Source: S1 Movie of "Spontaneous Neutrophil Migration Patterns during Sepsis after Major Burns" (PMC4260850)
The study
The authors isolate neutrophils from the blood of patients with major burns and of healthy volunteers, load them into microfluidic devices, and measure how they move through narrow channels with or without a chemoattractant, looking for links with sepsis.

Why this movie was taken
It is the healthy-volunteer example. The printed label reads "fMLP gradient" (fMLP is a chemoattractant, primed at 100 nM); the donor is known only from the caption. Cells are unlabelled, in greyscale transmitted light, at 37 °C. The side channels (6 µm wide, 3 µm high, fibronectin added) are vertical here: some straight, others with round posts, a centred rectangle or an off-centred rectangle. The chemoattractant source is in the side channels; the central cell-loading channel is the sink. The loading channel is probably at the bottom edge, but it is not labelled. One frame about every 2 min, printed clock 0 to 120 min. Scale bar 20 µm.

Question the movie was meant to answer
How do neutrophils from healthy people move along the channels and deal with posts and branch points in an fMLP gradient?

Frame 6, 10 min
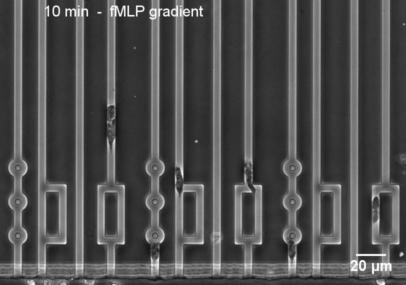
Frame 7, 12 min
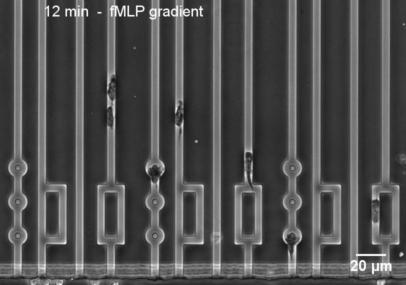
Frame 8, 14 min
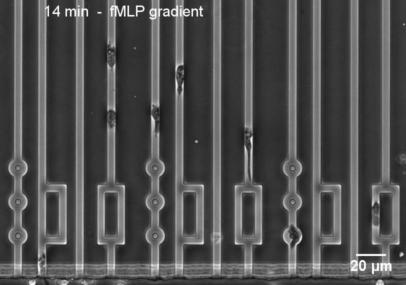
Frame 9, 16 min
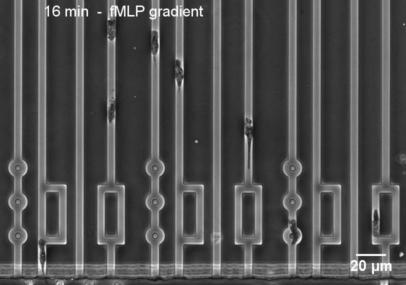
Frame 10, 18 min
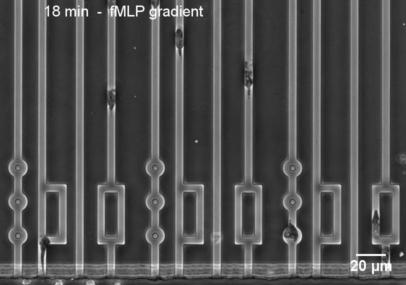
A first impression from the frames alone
Only the first post holds cells; identical later posts are passed quickly. Seen: one newcomer is held at the first post from about 10 to 24 min, then clears the second and third by about 26 min. The cell that enters the leftmost post channel at 38 min is likewise held at the first post from about 40 to 50 min, then is past the third by 54 min. A third cell reaches the first post at 10 min and the third by 12 min without a long hold. The posts look alike, so obstacle shape alone does not explain the delay. The held cells often have a drawn-out tail reaching back toward the channel mouth. Inference: the limiting factor may be incomplete polarisation or a rear still anchored near the entrance. Once one front dominates, a bifurcating obstacle may hardly matter. This would mean obstacle assays near an entrance partly measure entry maturation.

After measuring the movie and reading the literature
Two neutrophils recoil at the first post
In one healthy-donor movie, two of three white blood cells spent 10 to 14 minutes pushing past the first of three equal posts and sliding back before moving on quickly, but other cells also linger and slide back elsewhere, so the first post may not be special.

A neutrophil crawling in a tight channel must choose a side at each post. The first reader saw two healthy cells held at the first of three equal posts and then passing the others quickly, and suggested incomplete polarisation or a tail caught at the mouth. The test that would decide this, posts at varied distances from the mouth with labelled fronts and rears, cannot be run on these movies.

The timing is real. With drift of at most 0.2 px, cell 292 arrived at the first post at 10 min and cleared the third by 26; cell 18 arrived at 40 and cleared the third by 54; cell 155 went from first to third between 10 and 12 min. That is a long hold in 2 of 3 first-post passages and 0 of 6 later ones (p 0.08, not independent). Both held cells pushed their fronts beyond the post and fell back, so this is recoil, not waiting.

Several measurements go against a special first post. Cell 292's rear had left the mouth region by 14 min, yet it stayed about ten minutes more; only cell 18 kept a tail there. Two of two healthy entrants in straight channels, and two of two in one centred-rectangle channel, crossed the same depth within about 2-4 min, though one off-centred-rectangle entrant was slow and recoiled. Two cells in the healthy movie dwelt and moved back and forth for over half an hour in a stretch without posts, far past the entrance; a small mark there may matter.

The pattern repeats in 0 of 2 other movies. In S2 no cell passes the first post, and cells also stall at this depth in straight channels. In S3, without chemoattractant, one cell stays at the first post to the end, one crosses steadily, and one reaches the third post, returns to the first and tries again.

The paper already scores cells delayed at posts or turning back: healthy directionality in fMLP is 0.78, so some healthy delay is expected. I found no post-by-post times there. The nearest opened study describes fronts that split and retract in HL60 cells in channels of the same section, but in about 45 s, so it does not explain holds of 10 to 14 minutes. Position along the channel did not predict reversal in a related study.

What is seen is recoil at the first post in two cells from one donor. Its cause is untested. I judge it most likely variable passage with recoil, read in order from a very small sample, and not evidence for entry maturation.

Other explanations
(a) Tail anchored near the mouth as main cause: about 20%. For: 1 of 2 held healthy cells, and 1 S3 cell held to the end with a tail; anchored, elongated uropods are known. Against: the other held cell had freed its rear from the mouth. Seen: tail and hold coincide; untested: that the tail causes the hold.
(b) Immature polarity or slow entry: about 15%. For: in S2, cells in 2 of 2 occupied straight channels stall at a similar depth; 1 of 1 healthy off-centred-rectangle entrant is slow and recoils from 14 to 24 min. Against: healthy entrants cross this depth within about 2-4 min in straight channels (2 of 2) and in the x 110 rectangle (2 of 2); post versus straight, 2/3 versus 0/2, p 0.40; long stays occur well past the entrance; in HL60 cells, position along the channel did not predict reversal.
(c) Low fMLP near the sink, or another local cause: about 9%. S3 shows a first-post hold without chemoattractant, so a gradient is not necessary; concentration was not measured.
(d) Image or tracking artefact: about 1%.

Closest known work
Nearest: PMC10150694 (opened in passages): HL60 cells in 6 x 3 µm channels, 100 nM fMLF, bifurcations every 50 µm; fronts split, compete and one retracts, about 45 s. Same process and channel section; different cell and time scale, no first-versus-later comparison in passages read. Left as new: only the post-by-post times, with minutes-long recoil in 2 of 3 cells.
PMC4260850 (source, opened): scores delay at posts, not by post order.
PMC8595366 (opened in passages): weakly polarised, slow HL60 cells reverse more; no link with position along the channel. Straight channels, optogenetic.
PMC3808352 (opened in passages): neutrophils without filamin-A keep an anchored, elongated uropod; no posts.
PMC7220926 (opened in passages): neutrophil pairs take alternate branches; about direction, not hold time.
PMC6422936, PMC10187405, PMC9630475: seen in search only, not opened.

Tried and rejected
Drift or spliced frames as cause: rejected. Mouth-anchored tail as the single cause: rejected for cell 292. Entry slowness as general in healthy cells: not supported, but only two straight-channel entrants. Long stays only at first posts: rejected. Later posts never followed by retreat: rejected in S3. Whole-field brightness changes (frame 1, 94 min in the healthy movie; faint post-edge detections in S3) were ignored.

